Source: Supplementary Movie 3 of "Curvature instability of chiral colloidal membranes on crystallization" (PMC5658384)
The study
The authors use rod-like M13KO7 viruses (1.2 µm long, 6.6 nm wide, chiral), which the non-adsorbing polymer PEG drives to assemble into membranes one rod length thick. They compare the membranes' fluid and solid (crystalline) phases. No living cells are filmed.

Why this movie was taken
To follow single rods inside the membranes. About 1 in 30,000 viruses carries a fluorescent dye (DyLight 550, shown in red); the rest are unlabelled and invisible. Membranes are seen from above, so each labelled rod, pointing out of the screen, appears as a bright spot. This is widefield fluorescence with a 100x objective and 100 ms exposure. A fluid membrane and a solid membrane are shown, apparently one after the other (fluid first). White ovals in the later part mark areas at the membrane edge. The printed clock runs from 00:00 in the first frame to 03:20 in the last, apparently min:s (units not stated), and may restart between parts. Scale bar 10 µm.

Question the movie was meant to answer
How do individual rods behave over time in each type of membrane, and does this depend on their position in it?

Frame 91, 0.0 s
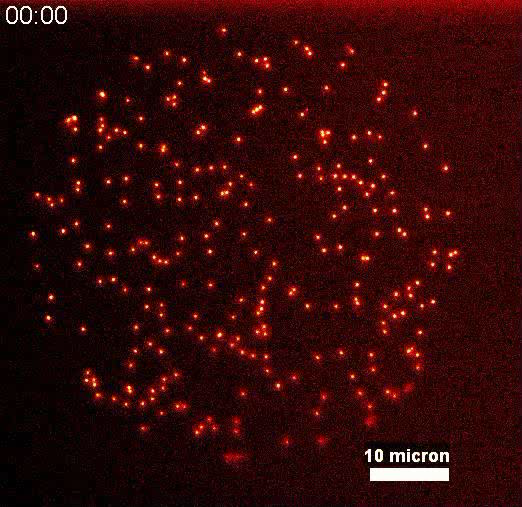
The system is a colloidal membrane: millions of M13KO7 rods standing side by side in a sheet one virus length (1.2 µm) thick. PEG does not stick to the rods. It is excluded from the gaps between them, so its osmotic pressure pushes them together, while electrostatic repulsion between the charged coats and small up-and-down fluctuations of the rods oppose close contact. In such membranes generally, chirality favours twist between neighbours, but a flat layer of parallel rods cannot accommodate it, so twist is expelled to the rim, where rods tilt. The sparse labelled rods act as tracers: in a fluid they should exchange neighbours and diffuse, whereas in a crystal they should stay caged in lattice sites, perhaps less tightly at the edge.

Here the membrane is a roughly round disk about 54 µm across, outlined only by its tracers. About 250 are visible, which at 1 in 30,000 implies roughly 7 to 8 million rods. Interior tracers are compact spots, as expected for upright rods, and are scattered irregularly, with no sign of segregation from unlabelled rods. A few along one stretch of rim look smeared, perhaps from tilt, motion during the exposure or defocus. The opening card names this the fluid membrane, at 25 °C, but one frame cannot show mobility.

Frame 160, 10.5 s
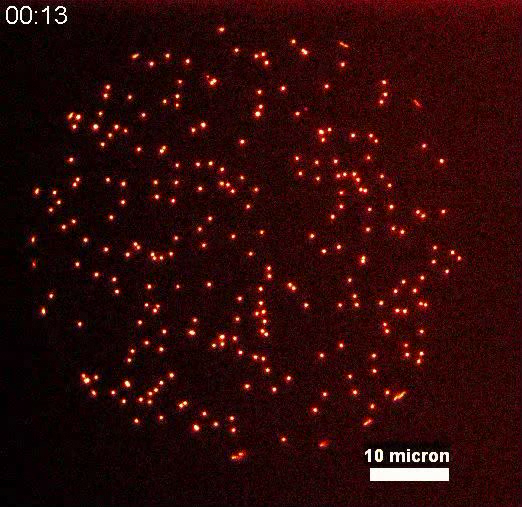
The membrane is behaving as a fluid in its plane: rods slip past one another while PEG's osmotic pressure keeps them packed upright in one layer. Over 13 s on the clock, many interior tracers shift by a few tenths of a micrometre to about one, in differing directions. Pairs close up or separate, so drift of the whole disk cannot explain it. The disk keeps its outline, showing that cohesion does not require fixed neighbours.

The rim is organised differently. With focus improved, several edge rods appear as streaks up to roughly a rod length long, lying along the rim, as expected if chiral twist turns them over there. Such tangential alignment, and the little a rod moves in 100 ms, argue against motion blur; the early smearing was partly defocus. One tracer near the rim apparently changes from a spot to a streak as it moves outward, suggesting that tilt depends on a rod's current position.

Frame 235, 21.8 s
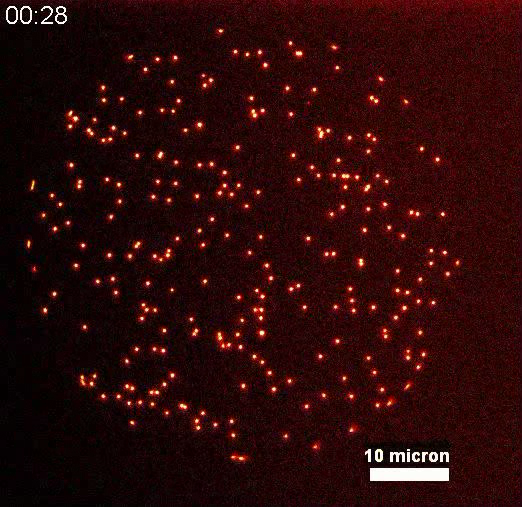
The interior is still fluid, and its rods move independently. In another 15 s on the clock, the typical tracer shifts by about half a micrometre and a few by one or more, tens of rod diameters. A small leftward drift of the disk contributes, but once it is removed the mean squared displacement rises in proportion to time, as for Brownian rods with no cage, giving a diffusion coefficient of 0.006 to 0.007 µm²/s. Rods near the rim and near the centre diffuse about equally fast. Some bright clumps in the upper interior have resolved into separate tracers, so these were rods that happened to lie close together, not bound pairs.

The rim now gives better evidence that tilt belongs to the location, not the rod. On the left, one tracer lengthens from near-spot to streak as it moves outward by about 0.6 µm; on the upper right, the rod that had leaned over moves back inward by a similar distance and shrinks to a near-spot. Rods thus seem to lean over or stand up as they cross the twisted border, in both directions. Another tilted rod at the lower right probably slid about two micrometres along the edge, so the border appears fluid too.

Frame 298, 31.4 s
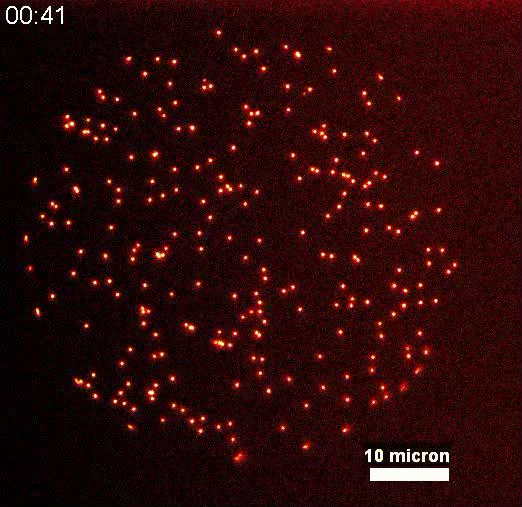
The rods keep exchanging surroundings in the interior, and chance encounters begin and end. Over 13 s on the clock, one bright spot in the lower-left interior opens into two tracers about a micrometre apart, while a loose group below the centre draws together until its spots nearly fuse. Neither attraction nor clustering is needed, since PEG squeezes all rods equally and Brownian motion brings the labelled few together or apart. Steps of typically half a micrometre, on top of slight leftward drift, fit the earlier diffusion estimate.

The left rim shows tilt being exchanged again: the long streak first lengthens to nearly a full rod length as its rod edges farther out, then shrinks to a near-spot as the rod moves back inward by about 0.4 µm, mostly in the second half. A tracer farther down does the same more weakly, longest when it is farthest out. Edge tilt thus follows excursions of a few tenths of a micrometre across the twisted border. At the bottom rim, two tracers merge into one blur, consistent with rods sliding along a fluid edge.

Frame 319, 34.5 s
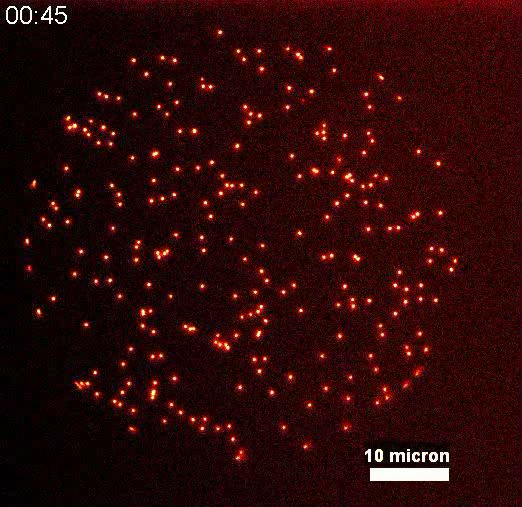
The interior keeps mixing by small random steps. Over only about 4 s on the clock, the typical tracer shifts by about a quarter of a micrometre and one in ten by half or more, less than in the earlier 13 s intervals. That is roughly what diffusion predicts, since displacement grows with the square root of time, and it supports the estimate of 0.006 to 0.007 µm²/s. The disk seems to drift slightly rightward now, but neighbouring rods still move differently.

Close encounters remain transient: the group below the centre that had nearly fused spreads into distinct tracers again, and the bottom-rim blur resolves into two rods, so neither was bound. Meanwhile a pair in the upper right interior nearly merges. Along the lower right rim, two streaks persist while interior rods stay compact, so tilt remains confined to the border.

One upper right interior tracer dims and blurs within the interval. It may have risen or sunk out of the layer, though partial bleaching is possible.

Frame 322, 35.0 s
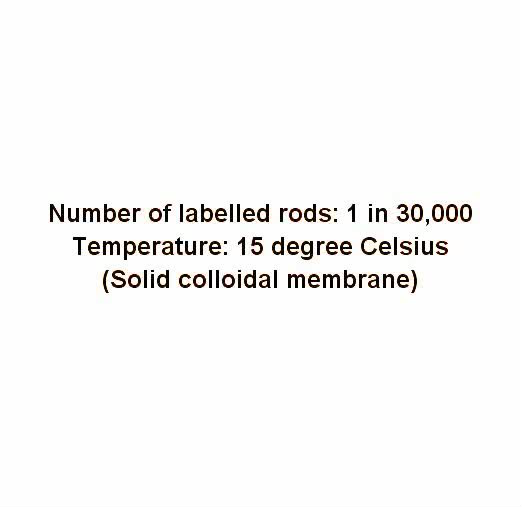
No rods are visible now: the fluid sequence has ended at 00:45, and the card introduces a solid membrane at 15 °C with the same 1 in 30,000 labelling, 10 °C colder than the fluid. Whether the next is the same membrane cooled or a separate one isn't stated, and no freezing has been shown.

Temperature probably acts by changing the balance between PEG's squeezing and the repulsion and fluctuations of the rods, so that they pack into a lattice. Slower solvent alone could not arrest them, since water thickens by only 2 to 3% per degree.

The tracers now offer a clear test. At 0.006 to 0.007 µm²/s, fluid rods would wander roughly 1.1 µm in 45 s. Rods caged by neighbours probably 10 to 20 nm away should appear still, apart from drift or rotation of the whole disk. Any independent movement confined to the rim would suggest that chiral twist weakens the lattice there.

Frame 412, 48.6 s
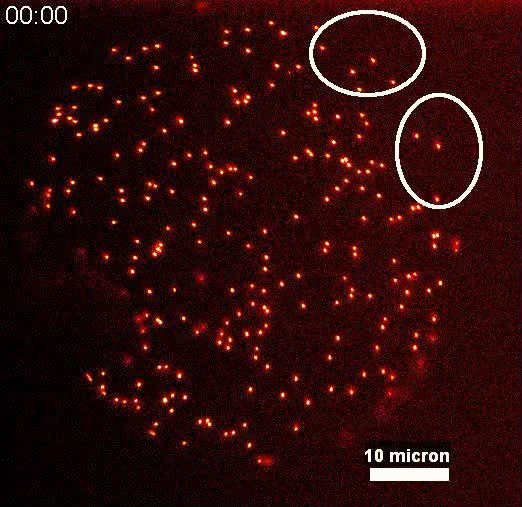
The rods of the solid membrane now come into view, as a single layer about 54 µm wide of mostly upright rods. The clock has restarted at 00:00, so rod mobility here is not yet tested. This is almost certainly the fluid disk after cooling: about half of the tracers fall on the positions seen in the last fluid frame once the pattern is turned by 2° and shifted, against about a fifth for unrelated orientations. Freezing thus kept the rods roughly where they were.

The tracers' irregular scatter does not argue against a crystal: labelled rods average about 3 µm apart, while lattice neighbours are far too close to resolve. Roughly 230 tracers at 1 in 30,000 imply about 7 million rods and, if hexagonally packed, a spacing near 20 nm.

The left side seems indented, but a faint haze lies in the gap, so the sheet is probably still there and bent out of focus rather than missing. That is plausible for a solid, which cannot flow flat again as a fluid would. One lower-left rim rod forms a short streak along the edge, suggesting that chiral twist still tilts rods there. The ovals mark upper-right border tracers, probably where rods may be less tightly caged.

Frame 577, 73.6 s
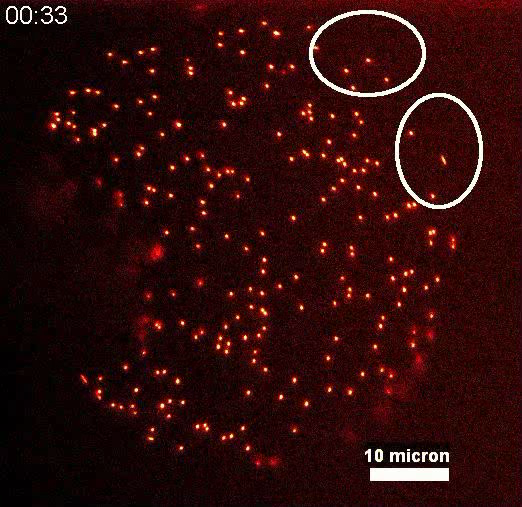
The interior rods are now caged, as in a crystal. Over 33 s on the clock, their pattern turns about a degree anticlockwise and drifts slightly left, yet neighbours about 2.6 µm apart hold their spacing to within 0.1 µm, typically 0.04. Fluid rods would have wandered about 0.9 µm, so diffusion is slower by a factor of at least a hundred. The left part of the sheet lags the rotation: its upper and lower ends shift by about 0.4 µm in opposite directions relative to the rest, smoothly and without neighbours parting, as in a solid being sheared or bent.

The edge is looser. In the right oval, an upright rod elongates after about 17 s as it moves a few tenths of a micrometre outward, then slides nearly 3 µm along the border relative to its neighbours within the last 10 s, so tilt and mobility appear together. The outermost rod in the upper oval also leans over for several seconds, slips about half a micrometre along the rim and largely returns as it stands up, while its inner neighbours stay in place. Twist probably disrupts the lattice in a narrow strip.

Rods on the left middle edge blur within the first 25 s, probably because the sheet bends out of focus there, so their mobility cannot be judged.

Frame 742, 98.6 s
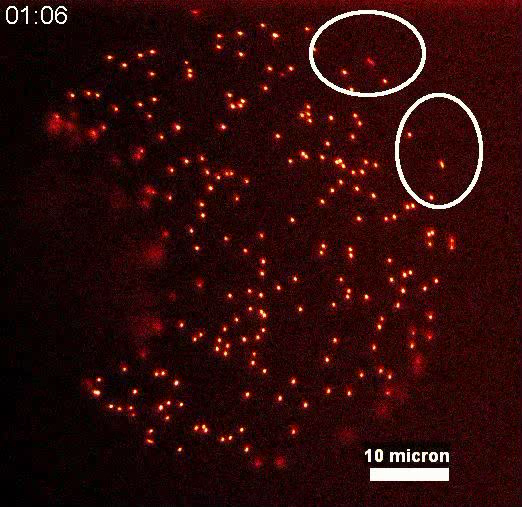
The solid interior stays caged for another 33 s on the clock. Its rods shift together by about 0.3 µm with almost no rotation, and in-focus neighbours keep their spacing to within 0.1 µm, where fluid rods would have wandered about 0.9 µm.

The edge stays loose. In the right oval, the tilted rod slides a further 1.3 µm or so along the border, then comes back by about one and shortens as it shifts slightly inward. This looks like diffusion along a fluid-like strip rather than one-way flow, with tilt again set by position. In the upper oval, the outermost rod stays a still spot for about 12 s, then becomes a streak along the rim and swings about a micrometre to and fro while its inner neighbours stay put, so loosening probably begins within a micrometre or two of the edge. A blurred bottom-rim rod also slides nearly a micrometre, much of it late on.

Blurring spreads along the left, abruptly at the upper left about 13 to 27 s into the interval, probably as the sheet bends away from focus, not as it melts.

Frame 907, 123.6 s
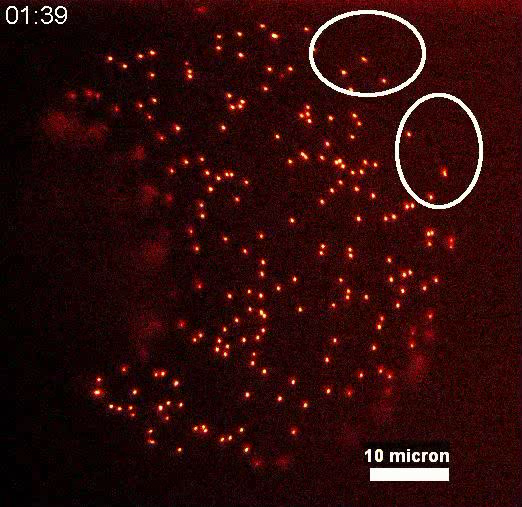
The solid interior stays locked while its rim keeps moving. Over another 33 s on the clock, interior rods share a shift of no more than about 0.1 µm, and in-focus clusters keep their spacing to within 0.1 µm, so caging still holds.

In the right oval, the tilted rod waits, slides about 1.4 µm one way along the border, then more than 2 µm back within roughly 5 s, and stays there as it shortens. This reversal supports diffusion along the edge. Over the 99 s so far its steps give roughly 0.06 µm²/s, several times faster than in the fluid interior, but the upper oval's rod gives only about 0.01, so two rods bracket the edge poorly.

In the upper oval, the edge rod slides about a micrometre, then edges slightly inward and stands up to a near-spot before lengthening again; its inner neighbours stay put. In both rods, tilt grows with each few tenths of a micrometre outward (correlation about 0.9), and mobility follows tilt: in 3 s the rods move 0.4 to 0.7 µm along the rim when leaning and only about 0.1 µm when upright. So the inner edge of the twisted strip already holds rods, while its outer part lets them slide, perhaps because tilted rods pack less tightly and lack neighbours on one side.

Blur deepens along the left and lower right while the centre stays sharp, probably because the sheet is curving.

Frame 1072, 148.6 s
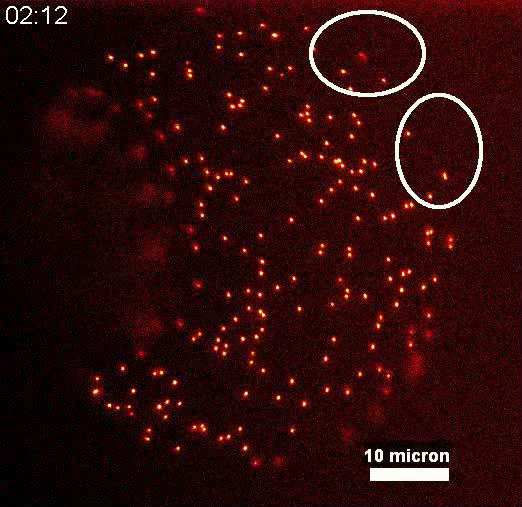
The solid interior remains a caged lattice. Over another 33 s on the clock, the rods turn together only about 0.2° clockwise and shift by roughly 0.1 to 0.2 µm, and sharp clusters keep their internal spacing.

The edge is still looser, but it moves unevenly. In the upper oval, the edge rod leans over and slides about 1.2 µm along the rim in the first 20 s, then comes back by about 0.8 µm, ending as a dim streak, while its inner neighbours hold still. In the right oval, the rod slips back slightly, advances by about a micrometre and partly returns, lengthening and briefly blurring on the way, so that it ends less than half a micrometre from where it began. Free diffusion at its earlier rate would predict a larger net shift, nearly 2 µm, but one rod can fall short by chance, and it spent part of the time upright, when edge rods hardly move.

Rods at the upper left blur further, whereas several at the bottom and lower right sharpen, reappearing where they had blurred. That favours a flexing or tilting sheet over a melting one: focus changes reversibly without the rods scattering.

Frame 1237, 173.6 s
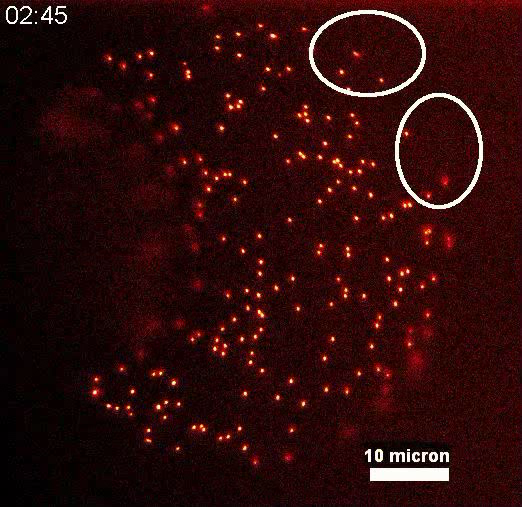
The lattice still cages its interior while the rim stays mobile. Over another 33 s on the clock, interior rods share a shift of at most about 0.3 µm and a turn of about 0.2° anticlockwise, about undoing the previous turn. Small rocking of the whole sheet, with neighbours holding their spacing, is what a rigid crystal should show.

Edge mobility also appears away from the ovals. A blurred bottom-rim rod slides over a micrometre along the border, mostly within a few seconds, then stays put, as does a tracer a few micrometres away throughout. A blurred top-rim rod creeps about a micrometre along its edge. In the upper oval, the edge rod slides about a micrometre in the first 12 s, then comes partly back and wavers by a few tenths of a micrometre while alternating between short and longer streak.

In the right oval, the rod lengthens to a clear streak as it slides back by about 0.6 µm, then shortens and advances by over a micrometre, then blurs in the second half. Rim tracers just below blur too, so this border is probably bending out of focus; the blur cannot be read as more tilt or as the rod leaving the membrane.

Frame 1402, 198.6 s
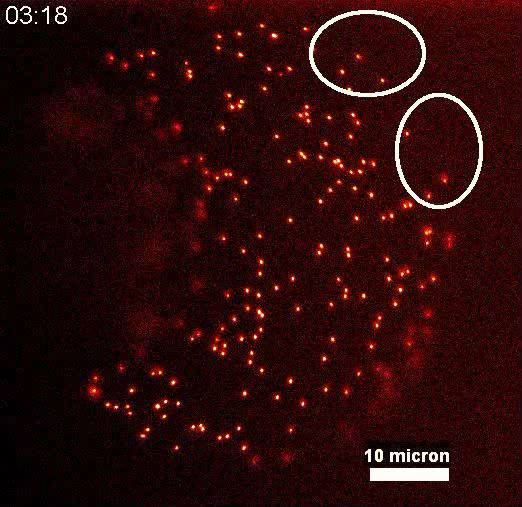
The solid interior remains a caged lattice through another 33 s on the clock. Its rods turn together about a quarter of a degree clockwise, and sharp clusters keep their spacing to within 0.1 µm. Over the whole 198 s, fluid rods would have wandered more than 2 µm, yet neighbours in this solid have changed their spacing by typically only 0.05 µm.

The rim still lets rods move and change tilt. At the lower left edge, a rod lengthens into a streak lying along the border, shifts by about half a micrometre and partly returns, then stands up as it moves inward, ending nearly a micrometre from where it began; the tracer just inside it stays put. The upper oval's edge rod alternates between streak and near-spot, finishing compact, about 0.2 µm farther in and 0.3 µm along the rim. Both fit twist being confined to a narrow, looser border.

The right oval's rod sharpens at times but hardly moves. Blur deepens along the lower right and at the far left corner, probably as the sheet flexes, so mobility there cannot be judged.

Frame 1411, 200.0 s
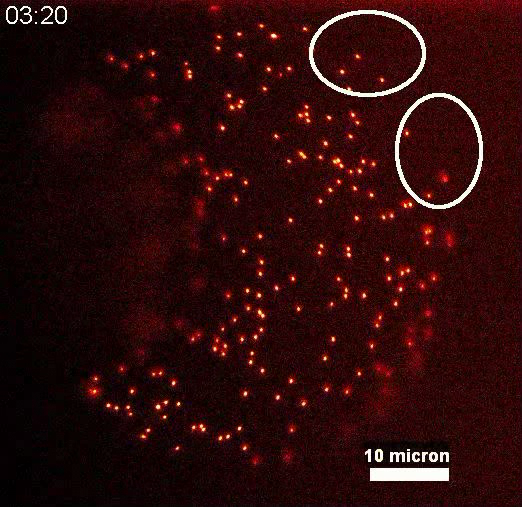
The solid membrane ends as it has behaved throughout, with its interior rods caged by their neighbours. Only about 2 s pass on the clock. The rods share a shift of less than about 0.1 µm, the top slightly one way and the bottom the other, as in a tiny anticlockwise turn of the sheet, and clusters keep their shapes. Fluid rods would have wandered only about 0.2 µm in this time, so this step adds little to the 198 s of caging already seen.

The rim rods in both ovals stay put within about 0.15 µm. This fits edge motion with pauses, but is too short to test it. Blur at the left and lower right hardly changes.

Taken together, the rods mix throughout the fluid membrane, but in the solid they clearly move and re-tilt only in a narrow border, probably where chiral twist weakens packing; there they slide mainly while leaning over. The tracers show arrest, not lattice order, so they alone cannot distinguish a crystal from a disordered solid.

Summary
PEG is excluded from between the rods, and its osmotic pressure holds millions of M13KO7 viruses upright in a disk one rod thick. Repulsion and thermal motion work against it. Through the fluid part (25 °C, clock 00:00–00:45), interior rods slip past each other, with mean squared displacement proportional to time and D of 0.006–0.007 µm²/s at every distance from the centre. Chance groups of tracers form and separate while the disk keeps its cohesion. At the rim some rods lie over along the border, shortening or lengthening as they move in or out by a few tenths of a micrometre, so tilt follows position, probably because chiral twist is expelled there.

After the 15 °C card, the clock restarts and runs to 03:20. Neighbouring interior rods now keep their spacing to within about 0.1 µm (typically 0.05), where fluid rods would have wandered more than 2 µm. They shift and turn together, mostly by a degree or less, with the left part deforming smoothly against the rest early on. Some rim rods still slide by up to nearly 3 µm and re-tilt. Blur spreads along the left and lower right, probably as the sheet bends.

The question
In the fluid membrane, rods throughout the interior wander independently (0–34.5 s labels), and border rods also tilt and slide. In the solid, position matters: interior rods are caged and move only with the sheet, whereas some border rods move and re-tilt. The frames at 73.6, 148.6 and 200.0 s show the contrast, with sliding clearest in the right oval (73.6–123.6 s) and re-tilting in the upper oval (73.6–198.6 s).

The movie answers clearly for mobility of the interior, but only partly for the edge, where few rods are labelled, some stay put and blur hides others. Caging shows arrest; it does not by itself prove crystalline order.

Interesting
First, the solid is almost certainly the fluid disk after cooling: about half of the tracers in the last fluid frame recur in the first solid one after a 2° turn and a shift, as many as recur between fluid frames 45 s apart and over twice the chance level. Freezing preserved the fluid's arrangement without contraction; the matched pattern is, if anything, 1 to 2% wider. I am sure of the identity, less of the widening. In another movie of this study, a cooled membrane solidifies outward from one nucleus, which would freeze rods in place in this way. Filming tracers through cooling would test it.

Second, the left middle is already hazy in the first solid frame, and blur spreads from there while rods above and below it initially stay sharp, so the sheet probably buckles locally rather than tilting as a plane. The cooled membrane in the other movie also bends at its rim once solid, which favours stress from freezing over chance contact with the glass. I am fairly sure of bending, moderately of its cause. Focal stacks during temperature cycles would help.

Third, the jumps and pauses of the solid's edge rods follow their tilt. In both ovals, moving outward by 0.3 to 0.4 µm goes with leaning over, and leaning rods move about three to four times farther in 3 s than upright ones. So the pauses may be returns to the upright, caged inner side of a twisted, premelted strip, rather than random traps. I am fairly sure of the correlation in these two rods, unsure of the cause and of how general it is. Denser labelling, polarised-light maps of tilt and virus mixtures with weaker chirality would test it.

